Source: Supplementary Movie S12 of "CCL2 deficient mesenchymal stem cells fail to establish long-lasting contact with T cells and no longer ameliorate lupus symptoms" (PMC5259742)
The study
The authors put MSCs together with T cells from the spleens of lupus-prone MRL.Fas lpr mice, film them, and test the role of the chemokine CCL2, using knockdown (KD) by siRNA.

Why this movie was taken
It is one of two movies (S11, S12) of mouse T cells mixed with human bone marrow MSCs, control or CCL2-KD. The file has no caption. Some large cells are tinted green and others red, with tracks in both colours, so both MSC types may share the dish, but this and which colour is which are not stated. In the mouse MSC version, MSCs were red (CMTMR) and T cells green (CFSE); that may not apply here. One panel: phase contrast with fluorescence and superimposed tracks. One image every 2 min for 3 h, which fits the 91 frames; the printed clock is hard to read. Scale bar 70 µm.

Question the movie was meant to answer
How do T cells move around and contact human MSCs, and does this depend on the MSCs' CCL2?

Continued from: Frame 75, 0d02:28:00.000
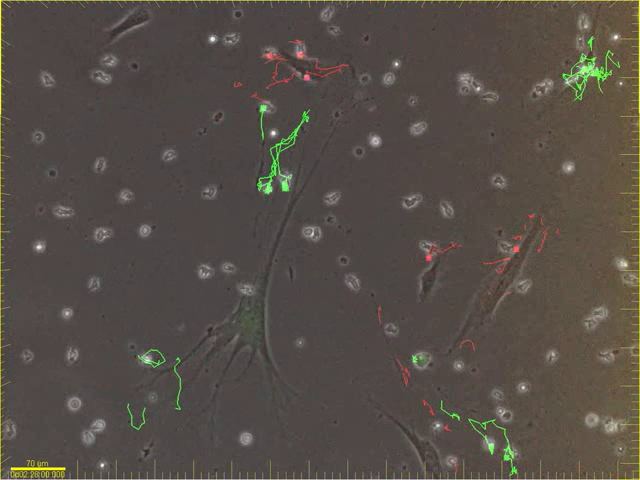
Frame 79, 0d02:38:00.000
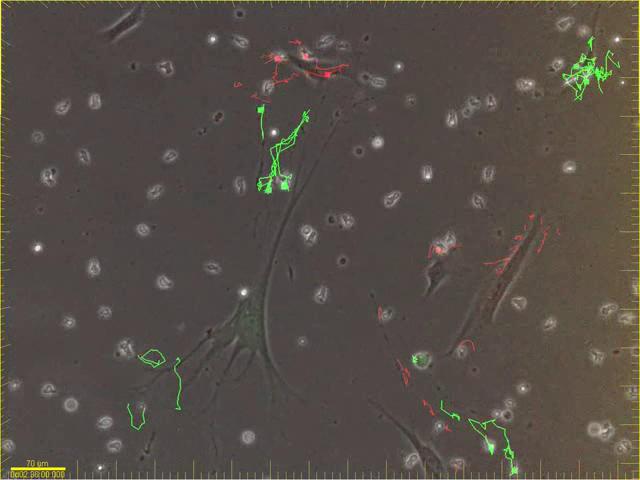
T cells are switching between holding, sliding and release, with the MSCs not acting in concert. The red-labelled MSC's marked flank contact ends by 150 min; that T cell then crawls almost 70 µm away by 156 min, 8-9 µm/min. An unmarked T cell on its opposite flank also separates. Meanwhile, another T cell travels about 40 µm to join the marked one at the compact MSC's tip, so MSC attraction or T cell-T cell adhesion could explain that pair.

The slender MSC keeps three contacts, one sliding roughly 25 µm along its flank. At the large green-labelled MSC, the lower-process visitor leaves, while the deep pair stays. A T cell beside its body rounds up by 152 min, probably a motility pause. The outermost T cell moves about 25 µm toward the slender MSC although its marker remains behind, so markers can also outlast close association.

Away from MSCs, four T cells touch in changing combinations, then disperse, again showing reversible contact independent of MSC CCL2.

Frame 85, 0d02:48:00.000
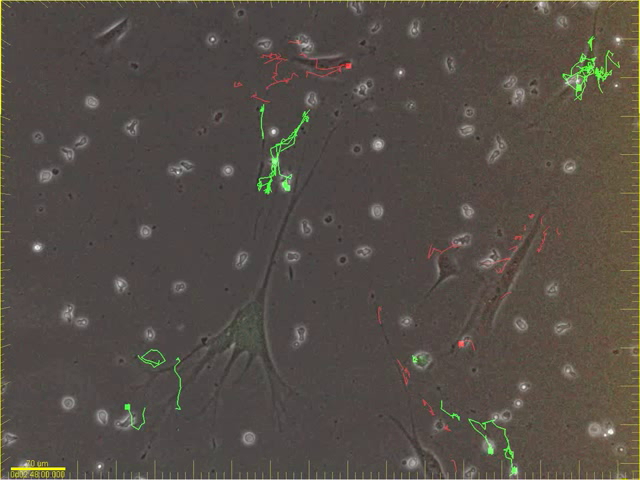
T cells show that gathering at an MSC can break up through their own movement. At the compact MSC's tip, a second T cell is marked by about 158 min and a crawler joins by 162-164 min. By 166 min both markers are gone. Two T cells move off as a touching pair, reaching or nearly reaching the red-labelled MSC's flank by 168 min, while one stays close to the tip unmarked. T cell-T cell adhesion or crowding could explain this shared departure without any CCL2 difference. At its lower tip, the red-labelled MSC holds a newly marked contact for about 10 min.

The slender MSC drops from three marked contacts to one by about 162 min, although T cells still lie along its upper side. One of those lost had held its trailing tip since 106 min, about 54 min, the longest marked contact on this MSC. At the large green-labelled MSC, a deep resident probably moves some 35 µm outward, so even that long hold looks reversible, while its partner on the other arm, there since about 88 min, stays. A T cell is marked near the lower processes by 166 min.

Away from MSCs, a crawler rounds up by about 162 min and stays round, either pausing or preparing to divide.

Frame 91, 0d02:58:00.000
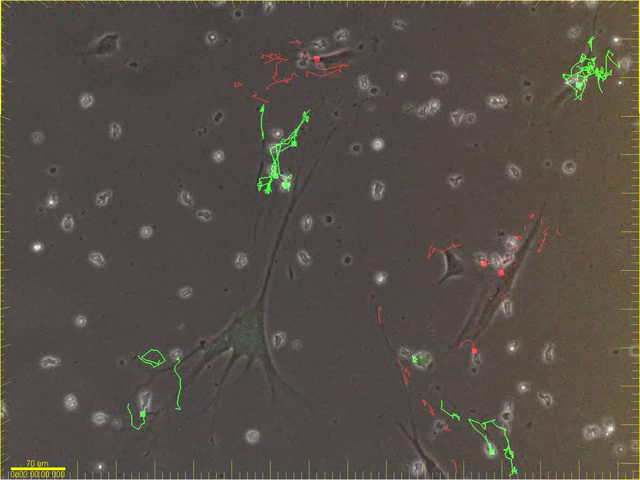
T cells are rebuilding at the red-labelled MSC the kind of cluster that dispersed from the compact MSC. The arriving pair is marked on its flank by 170 min. The T cell left at the compact MSC's tip then joins another crawler, and this second pair travels roughly 60 µm to the same flank by about 178 min. Four or so T cells gather there by 180 min, two marked. Arrival in pairs suggests that T cell-T cell adhesion helps build the group, though local chemokine remains possible.

At the large green-labelled MSC's upper processes, another T cell follows the familiar path about 50 µm inward, and the resident that drifted out has returned some 15 µm, supporting lasting guidance or adhesion. The slender MSC's marked T cell slides about 40 µm along it without leaving.

Two more T cells divide, both away from any MSC body. One long-round cell elongates at about 170 min and is cleaved by 172 min; another does the same at 174-176 min. T cells are therefore still proliferating in this dish, though these few frames cannot tell whether MSCs slow them.

The movie ends with turnover at both MSC types, but with residents still marked at the large green-labelled MSC since about 88 min and at the small one since 118 min. Without the knockdown's identity, CCL2 dependence stays unresolved.

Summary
Mouse T cells and human MSCs form a contact system with high turnover. T cells crawl amoeboidly at about 5-10 µm/min, with or without a stromal partner. They dock, slide along processes and leave, probably using integrins and actin. By 8 min several had reached the red-labelled MSC; one stayed about 40 min. It emptied by 62 min, regained a crowd at its tip around 92 min, lost it by 132 min and held a new group at 180 min, partly delivered by T cells travelling in pairs. The slender and spindle MSCs also carry the red label; their visits lasted mostly 10-30 min, with one of about 54 min at the slender cell's trailing tip (106-160 min). Between the large green-labelled MSC's upper processes, one site stayed occupied from the start to about 156 min and another from 88 min to the end.

The MSCs also moved the contact surface. The slender MSC shortened and advanced; the spindle put out a new process from about 112 min and held no marked T cell after about 116 min; a compact MSC pulled back around 120-132 min; and the large MSC's body shifted about 50 µm toward its fan of lower processes. T cells joined and parted away from MSCs throughout. Rounding was often a reversible pause, but three round T cells divided (about 122, 172 and 176 min).

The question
The movie answers this partly. It shows how T cells meet human MSCs: by active crawling, followed by brief visits, sliding or local residence (8, 48, 92 and 180 min). It does not establish dependence on CCL2.

The longest marked stays favour the green-labelled MSCs: the two sites above, and at the small green-labelled MSC one from 46 to about 174 min and another from 118 min on. The longest on red-labelled MSCs was about 54 min. The companion movie shows the same direction, with dense tracks and long residents at a green-labelled MSC and shorter red-set tracks. If CCL2 promotes holding, the green-labelled MSCs would be the controls, but that is an inference: the labels are not identified here, MSCs are few and differ in size, tracks were selected, one identity is uncertain after T cells mixed, and the small MSC's body is too faint to confirm contact. Secreted CCL2 could also spread between neighbours. A later paper states that human MSCs use CCL2 to attract mouse T cells (PMC7077055).

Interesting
T cells repeatedly used one path into the large MSC's upper processes (76-92 and about 170-180 min) and also travelled outward, one reaching the slender MSC at 146 min. This could be contact guidance or a persistent adhesive niche. I am fairly sure of the repeated route, less of the cause. Test by blocking ICAM-1 or VCAM-1 binding, with and without a uniform CCL2 background.

T cells left the compact MSC in pairs and gathered on the red-labelled MSC (166-180 min). T cell-T cell adhesion may spread contacts between MSCs. I am moderately sure of paired travel, but a shared attractant could explain it. Test by tracking sparse T cells and blocking LFA-1, which human T cells need to crawl on ICAM-1 in other work (PMC3153890).

T cells divided in the dish, each rounding, elongating and cleaving within a few minutes. I am confident of the three divisions, but all were away from MSC contact and three events cannot show whether MSCs suppress proliferation. Test by comparing division rates in T cells with and without recent MSC contact, and with control or CCL2-KD MSCs, over a day or more.

